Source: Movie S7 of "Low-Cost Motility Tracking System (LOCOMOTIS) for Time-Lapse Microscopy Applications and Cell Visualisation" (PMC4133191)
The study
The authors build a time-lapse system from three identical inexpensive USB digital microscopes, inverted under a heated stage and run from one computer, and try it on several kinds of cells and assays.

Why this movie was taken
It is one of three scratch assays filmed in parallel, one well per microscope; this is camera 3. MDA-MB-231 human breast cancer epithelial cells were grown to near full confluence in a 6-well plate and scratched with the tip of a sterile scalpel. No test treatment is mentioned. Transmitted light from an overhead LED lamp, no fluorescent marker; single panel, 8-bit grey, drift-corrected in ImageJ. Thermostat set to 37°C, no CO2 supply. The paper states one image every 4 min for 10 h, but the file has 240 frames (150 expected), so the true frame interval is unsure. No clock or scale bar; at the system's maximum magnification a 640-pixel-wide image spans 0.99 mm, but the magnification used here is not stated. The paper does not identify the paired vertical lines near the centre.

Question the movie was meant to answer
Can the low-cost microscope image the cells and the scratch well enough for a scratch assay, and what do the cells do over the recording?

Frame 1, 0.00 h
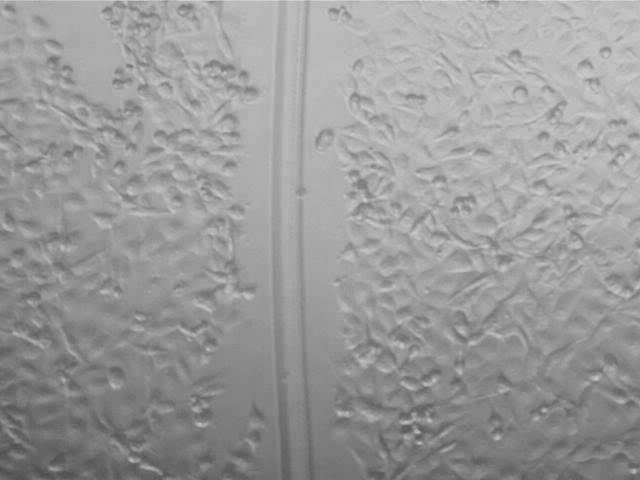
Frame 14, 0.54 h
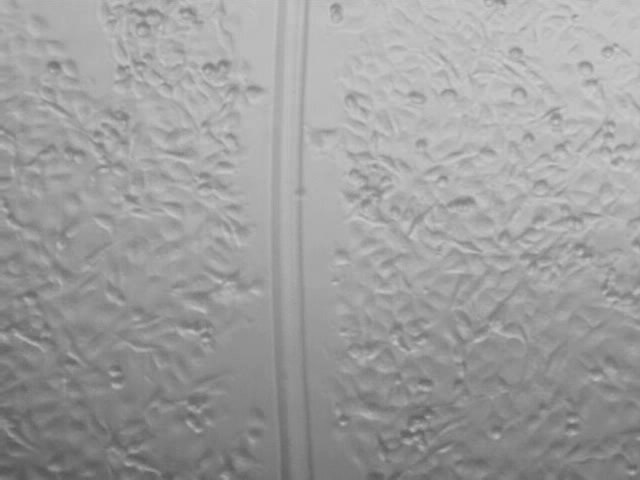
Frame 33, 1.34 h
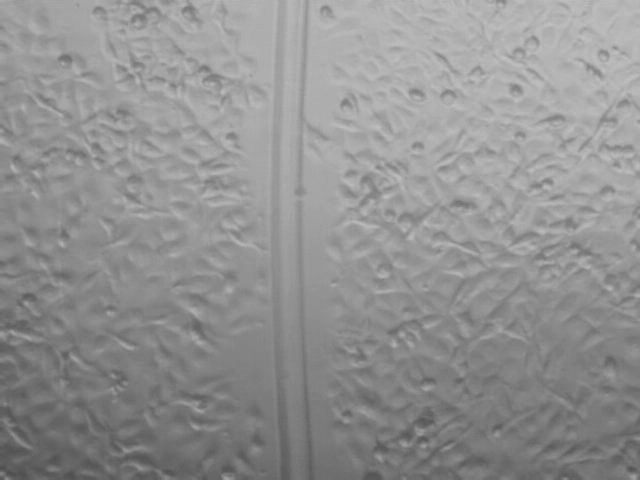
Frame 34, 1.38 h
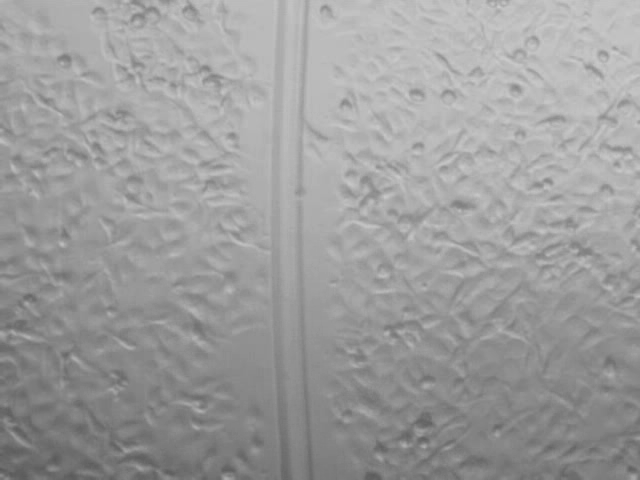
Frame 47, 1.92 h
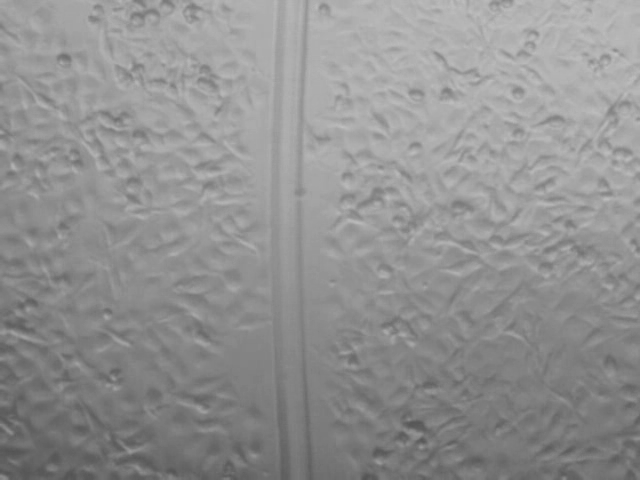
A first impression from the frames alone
Cells fill the flat plastic but treat the groove lip as a near-stop line; removal of the treated plastic surface may matter as much as the step. Seen: the empty share of the flat strip falls from about 63% to 12%, yet the groove stays almost empty and many processes halt or withdraw at a lip, on both sides. Established knowledge: culture plastic is surface-treated for adhesion, and sharp topography can also redirect cells. Inference: the scalpel may have cut through the adhesive surface, exposing plastic to which integrins grip poorly, so the groove could be a chemical barrier as well as a physical one. Repeated touch-and-retract at the lip fits poor adhesion, but ordinary probing would look the same.

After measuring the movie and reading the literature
Cells mostly stop at the scalpel groove's edge
In this movie, breast cancer cells refill the scraped flat plastic on both sides of a scalpel cut but mostly stop at the lip of the cut, with one cell clearly seen to climb in and spread; whether shape or a loss of sticky surface stops them was not tested.

Stated first: no test here separates shape from chemistry. There is no re-coating, depth profile or groove-free gap, so the cause is open, and the claim that cells withdraw at both lips was not borne out.

When a confluent layer is scraped, cells at the margin spread into the free space. Here two kinds of free space lie side by side: a flat strip cleared of cells, and within it a pair of lines the authors label the scratch channel, most simply a groove cut by the scalpel.

Cells treat the two differently. The flat strips go from 68% to 16% empty, while the groove stays at least 97% empty to frame 181 and is 87% empty at frame 235. The picture fades throughout, so I used a noise-cancelling measure and asked how often a front that reaches a line moves on. On flat plastic it advances about 8 px within 50 frames in 53-79% of rows, even 12 px from the groove. At the left lip it does so in 1% (18 blocks of rows), at the right in 9% (15 blocks).

How firm is this? The left lip holds at every threshold and lies below every control in which flat-strip cells, dimmed to as little as 35%, were moved across it. The right lip does not: at a loose threshold it rises to 42%, and one strongly dimmed control gives 12%. Across the three movies, 3 of 6 lips show a clear drop: both here and one in camera 2, itself threshold-sensitive. The other testable lips lean the same way with overlapping intervals; camera 1's far side is not testable.

The stop is not absolute. One cell entered near y=280 at about frame 145, spread into a spindle and covered most of the groove by the end. One process on the right touched the lip, bent along it and withdrew.

Why do they stop? The first reader proposed that cutting removed the adhesive surface. Two observations lean away: the one entrant spread and stayed, and the scraped flat strip refilled. Neither decides it. The entrant was slow, and a light scrape may leave the treated layer intact. A step alone could suffice; sheets are known to move poorly across topographic edges (PMC3504005).

The paper does not discuss this, but Figure 10B marks a residual gap about as wide as the groove. Plate damage as a confounder is in print (PMC6718675), where shallow grooves did not impede closure. What remains new is a small measured example at scalpel-cut lips, in one cell line. The chemical reading stays open at about one in five to one in four.

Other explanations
1. Exposed untreated plastic grips poorly (first reader). For: a cut is probably deeper than the treated layer (inference); the entrant is slow. Against: that cell spread and stayed (n=1). Serum could coat the cut (the paper says the scratch wells used the cell-tracking medium, 10% FBS) but might not restore full adhesion (established knowledge). Untested; about 25%.

2. Optical masking of cells in the groove. For: contrast fades; right-lip result threshold-sensitive; on the right one version of the 35%-contrast control (0.12) falls within the lip's interval, and in camera 2 left so do the half- and 35%-contrast controls (0.26-0.11); distortion not modelled. Against: the entrant, a particle and a round body are visible; the left lip falls below every control (0.21-0.82). About 10% as the main cause.

3. Fronts ran out of time or slowed by crowding or lack of CO2. Against: equal windows and at least 50 frames left; the line 12 px before the lip was passed. About 5%. It may explain the unclosed far side of camera 1.

4. Contact inhibition across the groove (about 30 px wide). Not tested separately.

5. Debris or residue from the blade. Not testable.

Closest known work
NEAREST: PMC6718675 (passages opened), magnetic scratch method. States that damage to the plate surface may affect migration rates; AFM relief 40 nm untouched, 160 nm pipette tip, 250 nm magnet; scalpel scratch as positive control for damage. SAME: the caveat itself. DIFFERS: its shallow grooves did not impede closure; the passages read give no migration across the scalpel groove (its Suppl. Fig. 5 was not opened). LEFT AS NEW: a count of front advance at a scalpel-cut lip against flat plastic in the same field, for one cell line, clear on 3 of 6 lips.

PMC3504005 (passages opened): corneal epithelial sheets migrate about 3 times less efficiently perpendicular to a silk edge. Same: edges hinder crossing. Differs: moulded repeated features, other cells.

PMC5739469 (passages opened): scratch assay destroys the ECM coating, the chemical rival in general form.

PMC11032384 (passages opened): limits of the scratch assay; polystyrene must be activated before culture.

PMC10464081 and PMC12723282 (passages opened): nothing on groove crossing. PMC521074 (opened): no match. PMC3176770, search result only: Schwann cells guided along 30 or 60 µm features.

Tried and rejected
Raw groove texture: noise inflates it late (0.13 to 0.42), replaced by adjacent-frame products. First injection control: invalid, since the groove counted as occupied before the lip was reached; it left 9 and 38 rows in the main movie (0.44 and 0.74), 0 and 51 in camera 2, none in camera 1; redone by moving a strip across the lip in the main movie and camera 2. No valid positive control for camera 1. Camera 1 groove occupancy (up to 29%): blobs at fixed rows are residual groove lines. Late blobs near rows 12-16 in the main movie and camera 2: no clear cell in zooms; camera 2's blob near rows 58-59 was not resolved. The automatic tip position jumps to beyond the right lip at frame 225, a merge with neighbouring signal, so complete crossing is not claimed. Withdrawal on flat lines is probably understated, as following cells fill the place, so that comparison is weak either way.

